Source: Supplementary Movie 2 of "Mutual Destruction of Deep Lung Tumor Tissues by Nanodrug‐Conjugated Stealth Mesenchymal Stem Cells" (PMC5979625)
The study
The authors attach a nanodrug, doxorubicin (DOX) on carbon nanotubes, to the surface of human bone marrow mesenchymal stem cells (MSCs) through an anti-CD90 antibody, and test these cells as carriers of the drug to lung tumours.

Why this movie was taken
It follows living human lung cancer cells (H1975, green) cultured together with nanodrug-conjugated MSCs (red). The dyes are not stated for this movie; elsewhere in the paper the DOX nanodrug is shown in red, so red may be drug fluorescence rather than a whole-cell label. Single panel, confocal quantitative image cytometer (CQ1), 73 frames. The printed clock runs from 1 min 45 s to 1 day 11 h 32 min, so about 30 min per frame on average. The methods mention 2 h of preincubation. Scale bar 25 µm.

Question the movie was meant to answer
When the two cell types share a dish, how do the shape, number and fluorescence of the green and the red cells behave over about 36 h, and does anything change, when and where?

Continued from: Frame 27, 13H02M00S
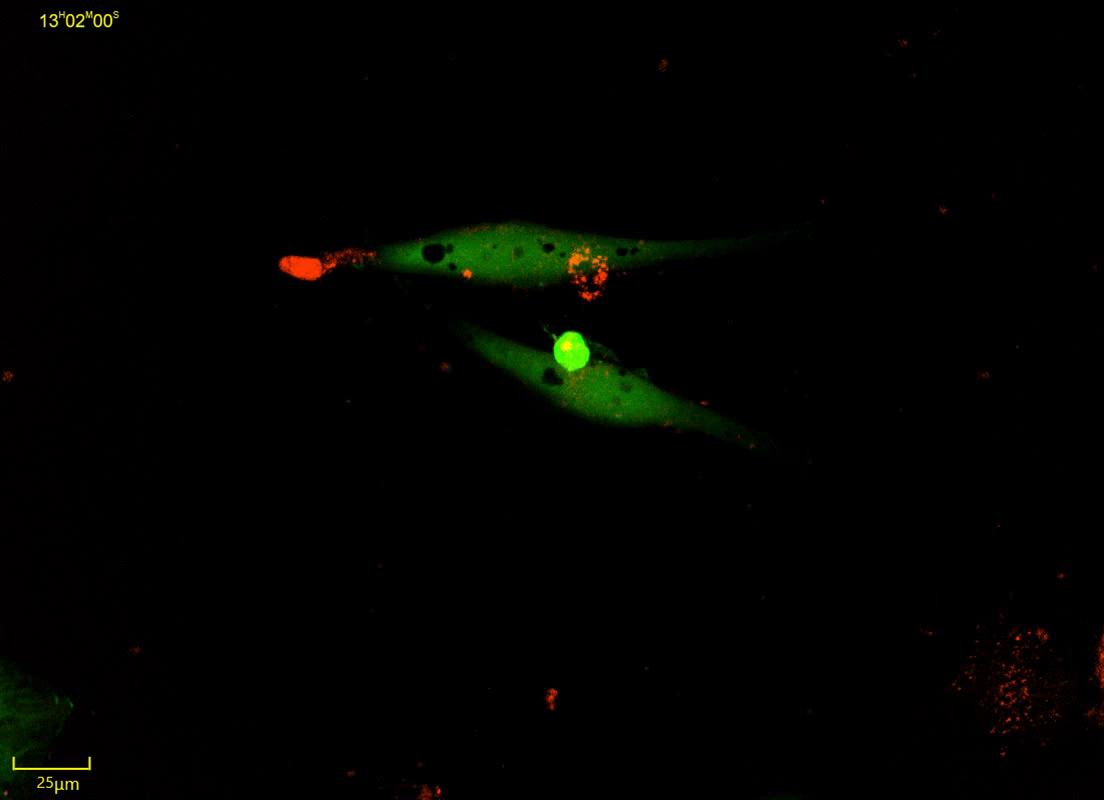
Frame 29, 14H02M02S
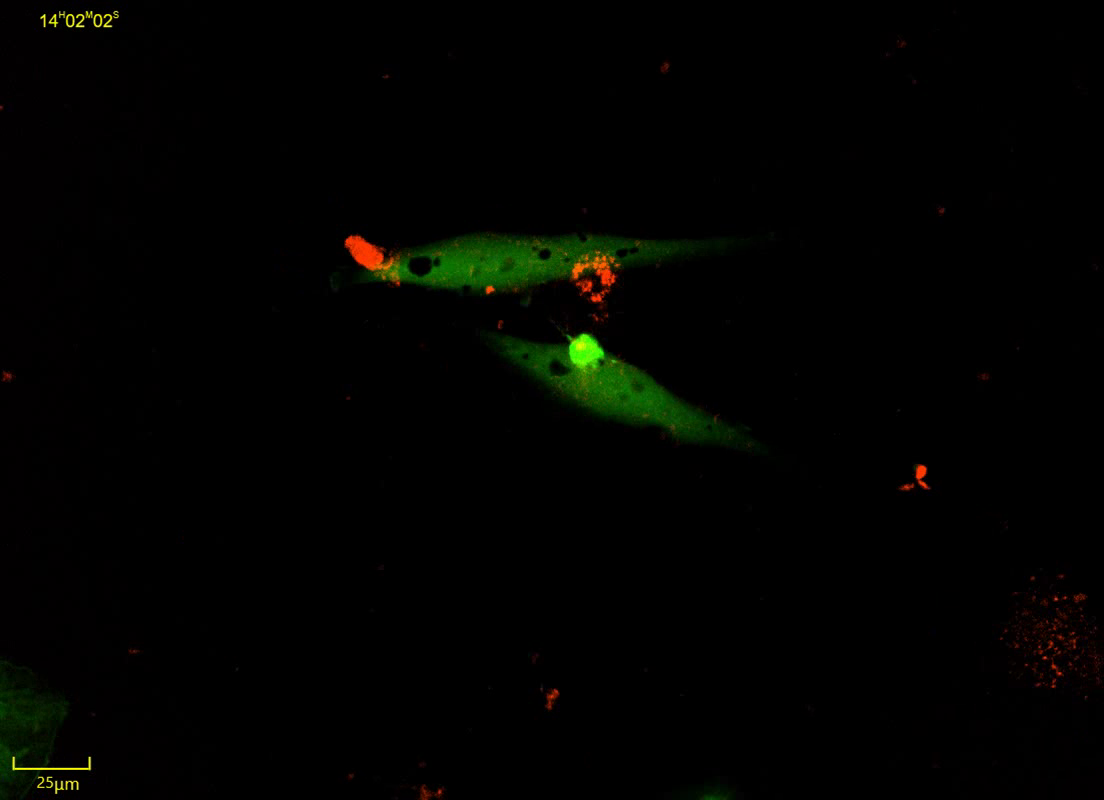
The MSC that reached for the upper H1975 cell now brings its body after the process. Its drug-filled nucleus advances about 17 µm in the first half hour and 5 µm more in the second, closing on puncta already at the tumour cell's tip. A process leading and the nucleus following suits active migration, probably with actomyosin and microtubule motors moving the nucleus; a pull through adhesions to the tumour cell remains possible. The tumour cell does not retreat: its vacuole moves about 6 µm toward the carrier and its faint tip slides past the nucleus.

The bright speck in that cell moves about 9 µm the other way, away from the vacuole, so its earlier approach was not delivery to a fixed destination; rearward surface flow or vesicle transport would fit.

The second-contact puncta persist around a dark centre. The lower-right carrier also advances about 20 µm. The rounded cell becomes slightly smaller and lumpier, compatible with dying, but both spindle cells stay adherent and no tumour nucleus fills with drug signal.

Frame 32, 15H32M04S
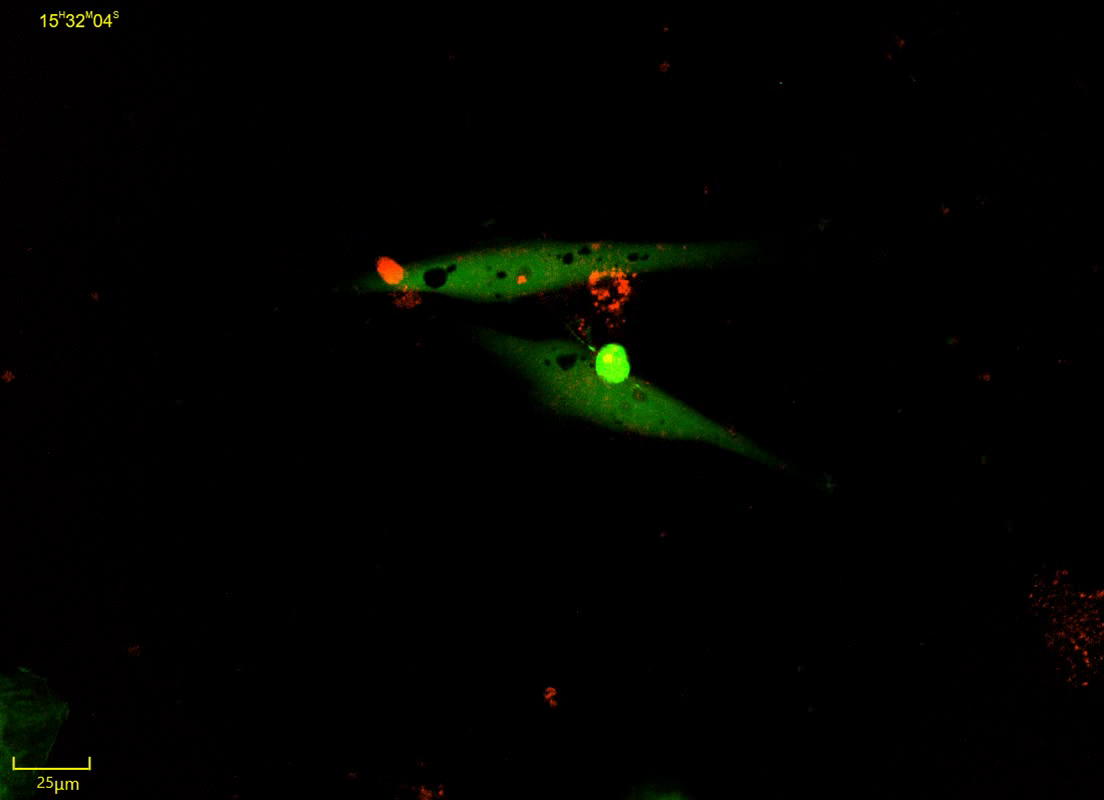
The reaching MSC now follows the upper H1975 cell as a close contact. Its drug-filled nucleus advances about 10 µm onto the tumour cell's tip, while that cell's large vacuole backs off about 6 µm, so the pair shifts together, fitting adhesion or pursuit. The nucleus goes from about 14 µm long to a rounder 9-10 µm; turning, focus or squeezing could explain this, as could doxorubicin-driven condensation.

The bright speck and a small dark compartment beside it leave the tumour cell's margin together and end about 6 µm inside its outline. Shared inward transport favours endocytosis over surface attachment, without proving it.

The second-contact puncta tighten into a ring about 13 µm wide around a dark centre, with stragglers beyond. This resembles vesicles around an unstained nucleus, supporting a living carrier.

The rounded cell looks lobed, then smooth and slightly larger, weakening my dying reading. The lower-right carrier is leaving the field. No tumour nucleus fills with drug signal.

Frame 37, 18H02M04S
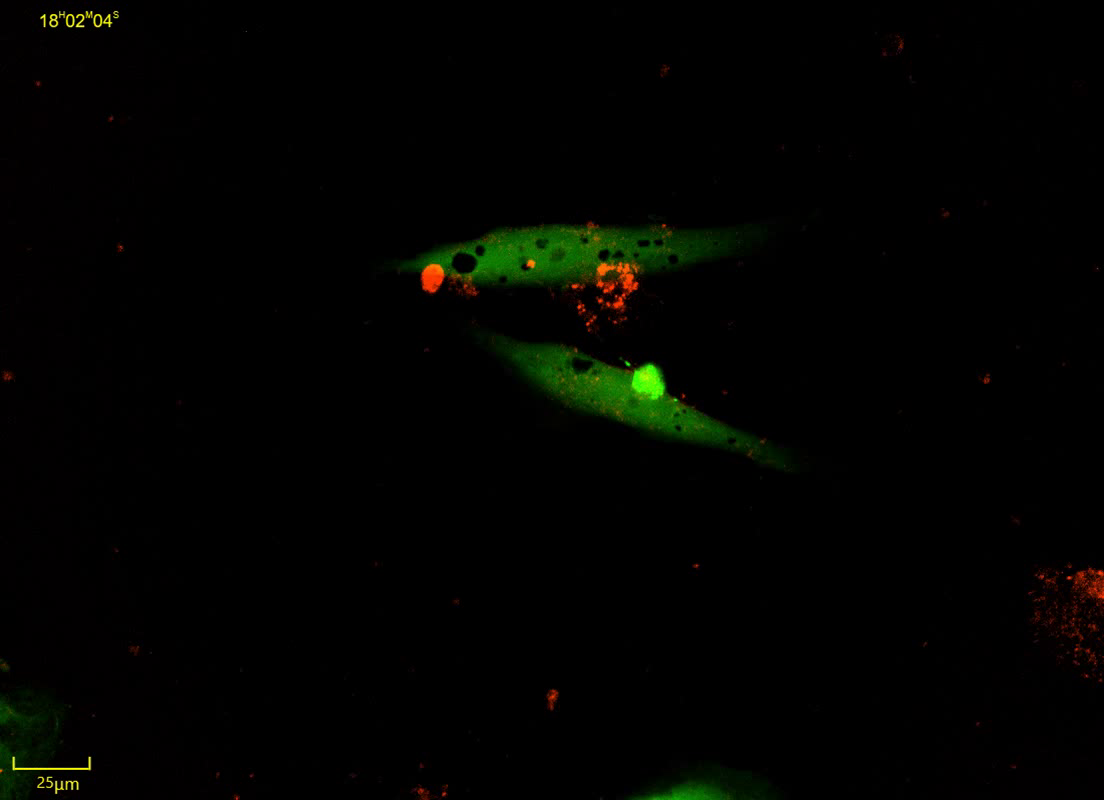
The carrier MSC stays with the upper H1975 cell and passes from one side of its tip to the other. Its drug-filled nucleus edges along the upper margin until 17H02, then crosses about 12 µm in an hour while the tumour cell withdraws: its vacuole first slips toward the carrier, then retreats about 15 µm. The MSC's puncta move with them, so adhesion with joint movement or active following both fit. The nucleus lengthens to about 12-13 µm before rounding again, so my condensation idea weakens; deformation or turning is likelier.

The bright speck remains inside the tumour cell's outline, still compatible with uptake. The ringed cluster persists and extends puncta toward the lower cell. Small vacuole-like holes become somewhat more numerous in the upper cell, perhaps early stress, though focus could contribute.

The rounded cell slides about 13 µm and becomes smaller and angular, reviving the dying reading. The lower-right carrier, which I called departing, lingers with a nucleus-like signal at the edge. No tumour nucleus fills with drug signal.

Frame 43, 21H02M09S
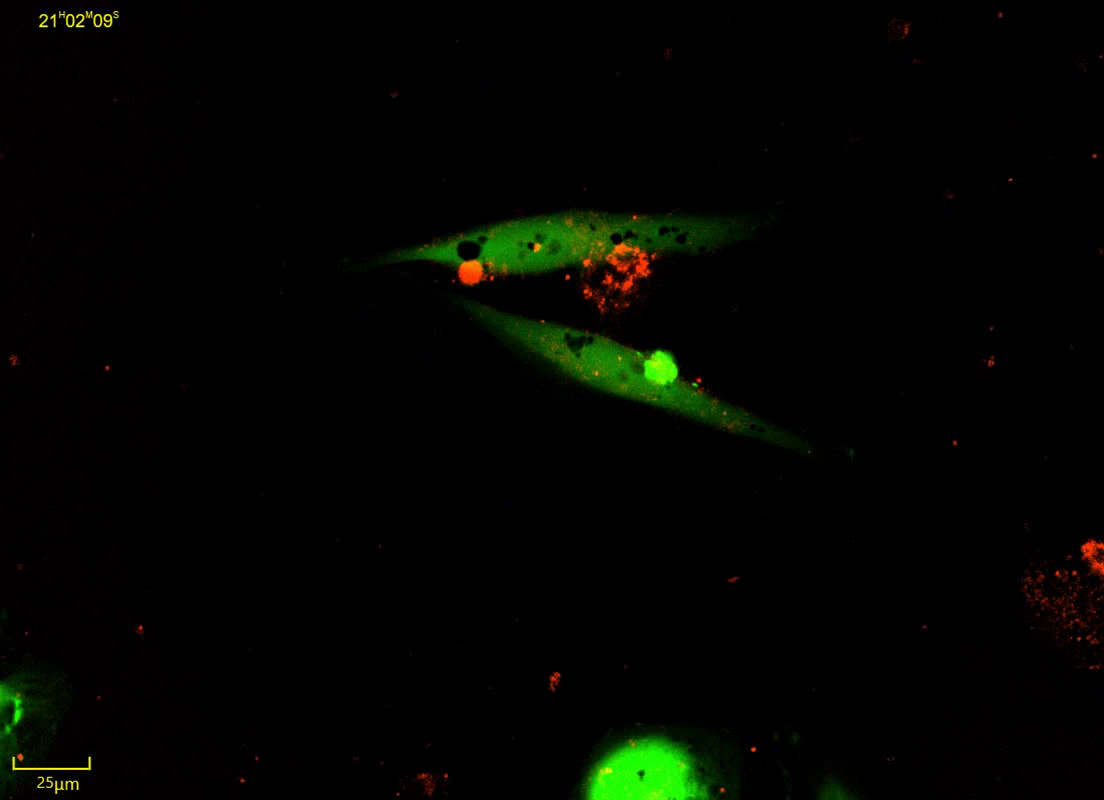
The carrier MSC now slides along the upper H1975 cell instead of riding with it. Its nucleus stays near the tumour cell's tip until 19H32, when it lengthens and shows a dark, nucleolus-like patch, then moves about 13 µm by 20H32 to lie beside the large vacuole, which hardly moves. This differential motion argues against passive towing; nuclear translocation through a crawling MSC is likely, especially as the nucleus reaches where its own puncta had led. The nucleus ends round again.

Drug-positive puncta keep gathering on or in the still-spread lower cell: about 50 now overlie it, against some 15-20 in the first hours, and its mean drug signal has risen about fourfold, a third or so of that in this interval. Its own label has risen far less, so bleed-through is unlikely. Slow endocytosis of shed nanodrug would explain this, though surface binding could too.

The tumour cell's faint tip extends past the carrier, and the lower cell's tip grows roughly 6-8 µm toward the same spot, so both remain motile.

A tumour cell at the field's bottom edge becomes much brighter and dome-shaped, mainly from 19H32. Rounding would thicken it, before mitosis or under stress, but a brighter part entering view is possible. The small rounded cell stays undivided, ending lobed. No tumour nucleus fills with drug signal.

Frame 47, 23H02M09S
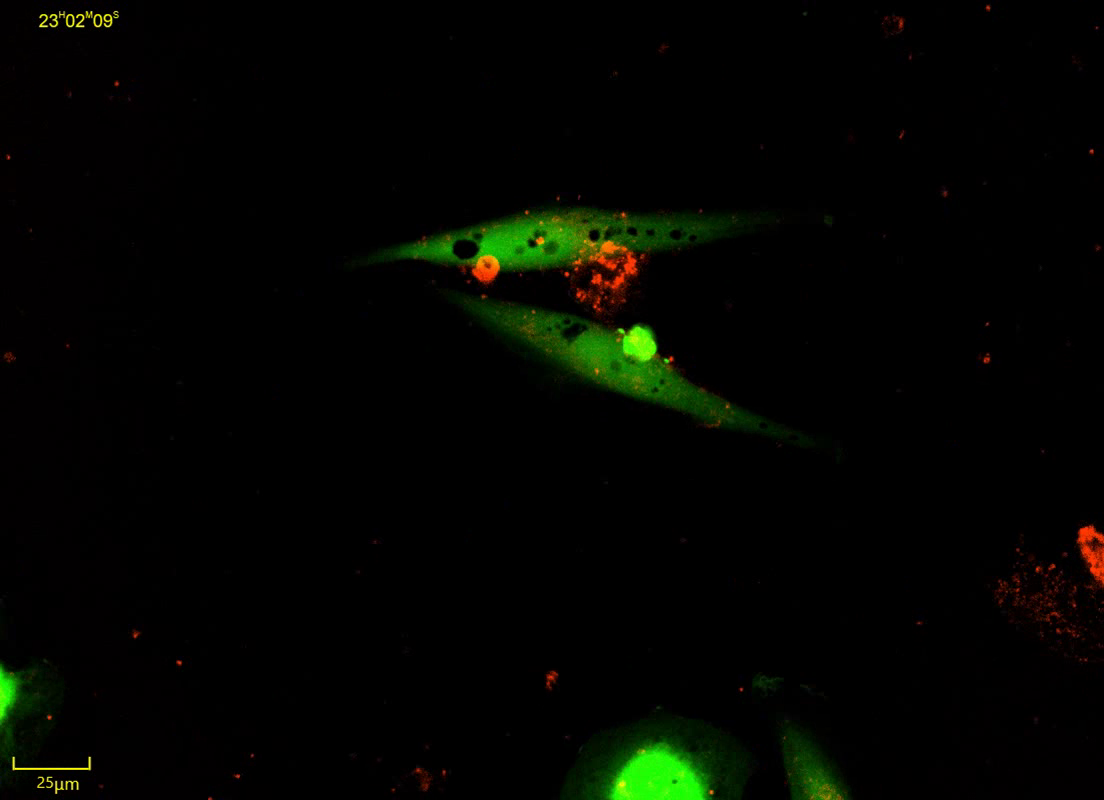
The reaching MSC's nucleus is still deforming beside the upper H1975 cell, but has advanced only about 5 µm. It leaves the tumour cell's margin and becomes irregular by 22H02, overlaps the margin again by 22H32 and rounds up with a dark, nucleolus-like centre. Squeezing, turning or focus would explain these changes. At only 8-9 µm wide with few puncta around it, it could instead belong to a shrinking, injured carrier, or be engulfed material.

Vacuole-like holes in the upper cell's long process line up in a row, probably along microtubules; its internal speck stays put. The lower cell's body moves about 5 µm toward the ringed cluster. The rounded cell slides roughly 11 µm, mostly after 21H32, still lobed and undivided.

The bottom tumour cell shows a thin apron around its thick centre, so my pre-mitotic rounding reading weakens: spreading or migration into view fits better. A neighbouring tumour cell extends a process into the field. The lower-right carrier's nucleus and puncta edge back in. No tumour nucleus fills with drug signal.

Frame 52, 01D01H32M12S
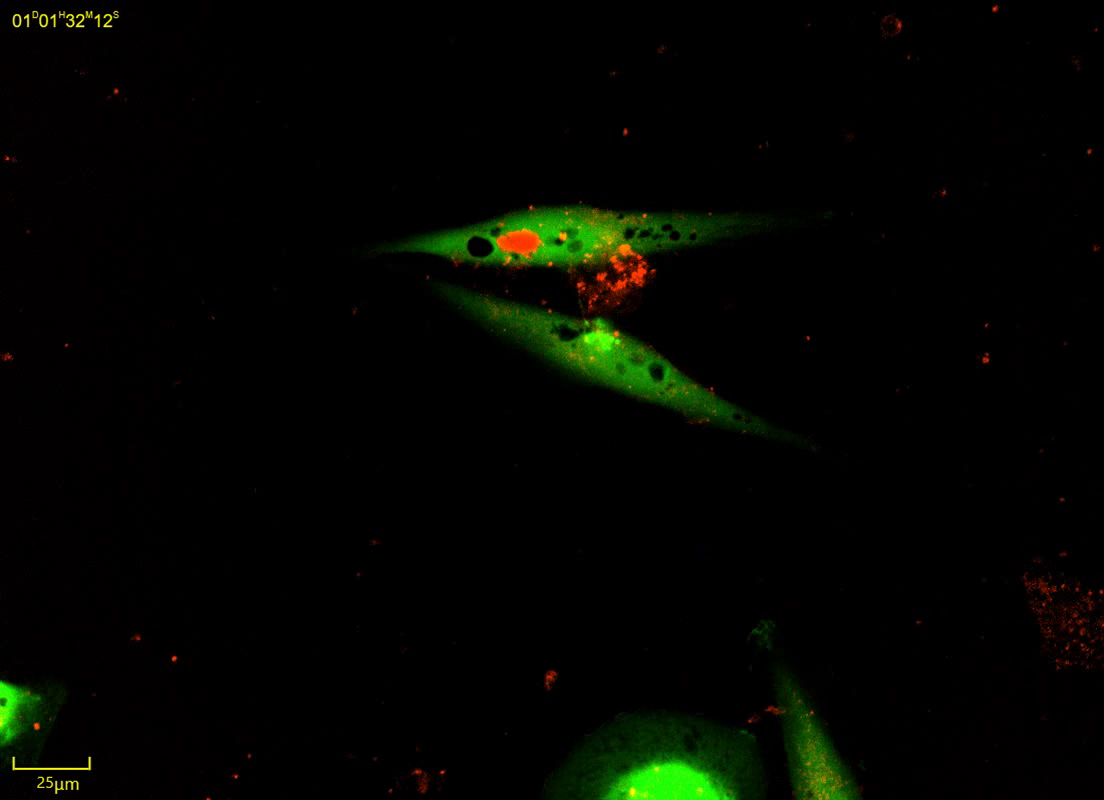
The carrier's drug-filled nucleus moves fully within the outline of the upper H1975 cell and appears to become embedded there. It crosses the margin by 23H32, lengthens from about 9 to 14-15 µm by the next frame, then rotates steadily in one direction, roughly 120° in 1.5 h, ending along the tumour cell's axis near its vacuole. At 23H32 the tumour label still shines through it at about two-thirds of the surrounding level; by 01H02 it is below a tenth, with label all round. The body therefore displaces the tumour cytoplasm in this focal plane. Engulfment (entosis or phagocytosis), or a deep pocket in the tumour cell, fits this better than an MSC merely crawling across, although a nucleus pressing up from beneath could also exclude label, and no vacuole-like halo separates it. Regained length weakens my shrinking-carrier reading, and because it came from outside, this is not the tumour nucleus filling with drug.

The rounded cell slides about 13 µm along the lower cell and, mainly after 00H02, collapses into a smaller, dimmer, irregular patch. Death with fragmentation, or engulfment, is likelier than spreading. A roughly 6 µm hole opens in the lower cell during the last half hour, probably a swelling or fusing vacuole.

The neighbouring tumour cell at the bottom advances its speckled process nearly 20 µm, while the lower-right carrier's nucleus leaves view.

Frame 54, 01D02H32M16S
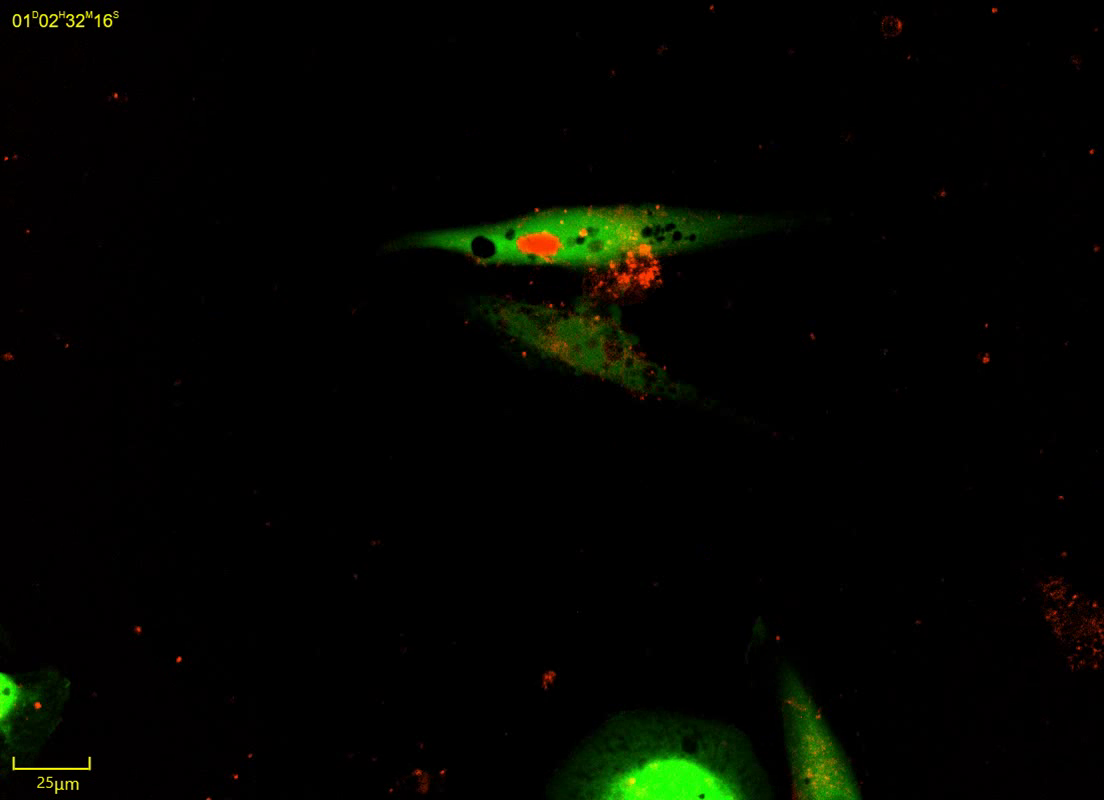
The lower H1975 cell appears to die abruptly, the first clear collapse of a spread tumour cell here. By 02H02 its hole has widened from about 6 to 9 µm and the bright patch left by the rounded cell has dispersed, yet the cell remains a filled spindle. Half an hour later it has lost most of its label, its outline is ragged and foamy, and its visible body has shortened from about 135 to 80 µm, leaving a faint thread. The upper cell stays bright, so a focus change is unlikely. Sudden leakage through a ruptured membrane, as in necrosis or late apoptosis, fits best.

Drug-positive puncta and a faint meshwork mark the remains, but no nucleus fills. The total drug signal there rises only modestly as the label falls by more than half, so most of these puncta were already on or in the cell before it ruptured. That timing makes delayed doxorubicin injury plausible; light stress or spontaneous death remains possible.

The drug-filled body within the upper tumour cell keeps its length, still excludes nearly all the tumour label and moves roughly 6 µm away from the large vacuole. That cell keeps its own label and spindle shape despite its probable cargo.

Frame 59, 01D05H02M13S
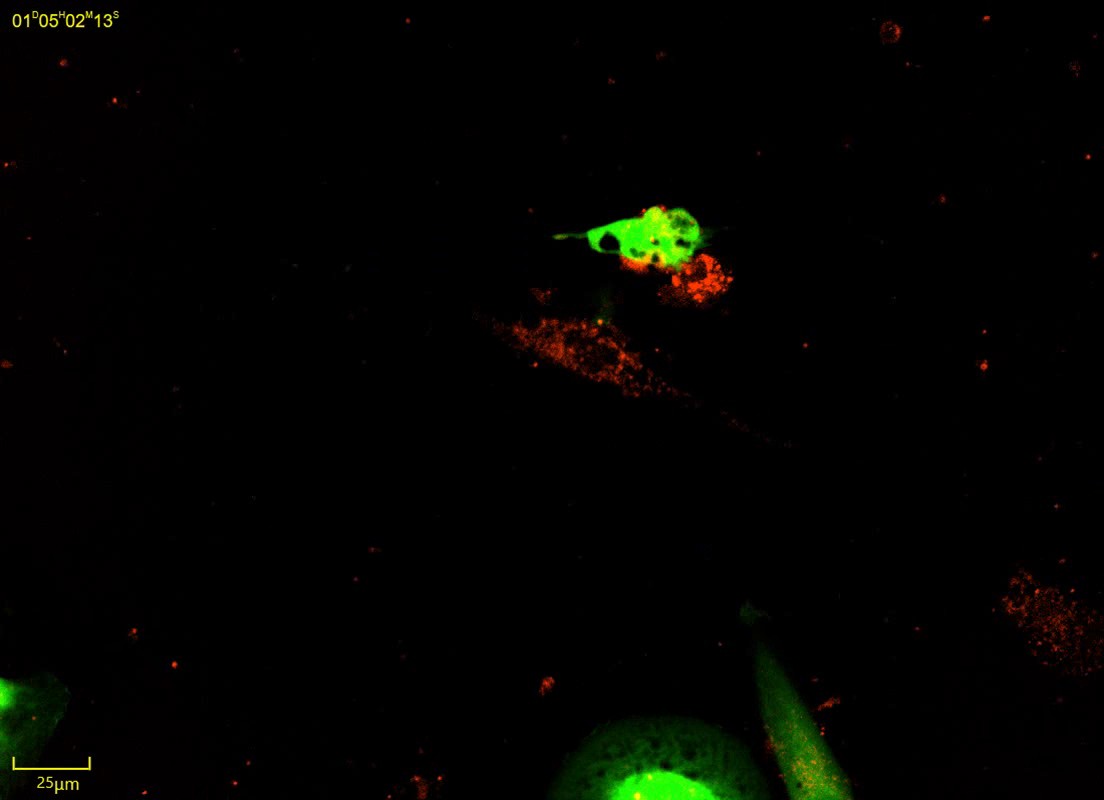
The upper H1975 cell abruptly contracts, the second central tumour cell to fail. It stays spread, with its vacuoles and embedded drug-filled body almost fixed in place, until 04H32. Within the next half hour it shrinks from about 150 µm to a bright, lobed body about 37 µm long with thin retraction fibres. Its retained label argues that its membrane still holds. Lost adhesion with blebbing fits apoptosis, in which caspase-cleaved ROCK1 drives forceful contraction and blebbing (PMC8087448); detachment under stress is an alternative. A flattened drug-bright patch about 10 µm long now lies at the contracted cell's lower margin, probably the embedded body carried along and squeezed. The ringed cluster shifts about 14 µm, probably dragged with it.

The lower cell lost nearly all its remaining label by 03H02, supporting membrane rupture. The drug signal in its unchanging footprint roughly doubles from the pre-rupture level, as puncta around a dark, nucleus-sized gap. With puncta present before death, this favours cytoplasmic uptake over the overlying meshwork I described, though some of the late gain may be binding to the remains.

The bottom tumour cells keep their label and spread shape, so injury is not field-wide. Delayed drug toxicity is plausible, but unproven.

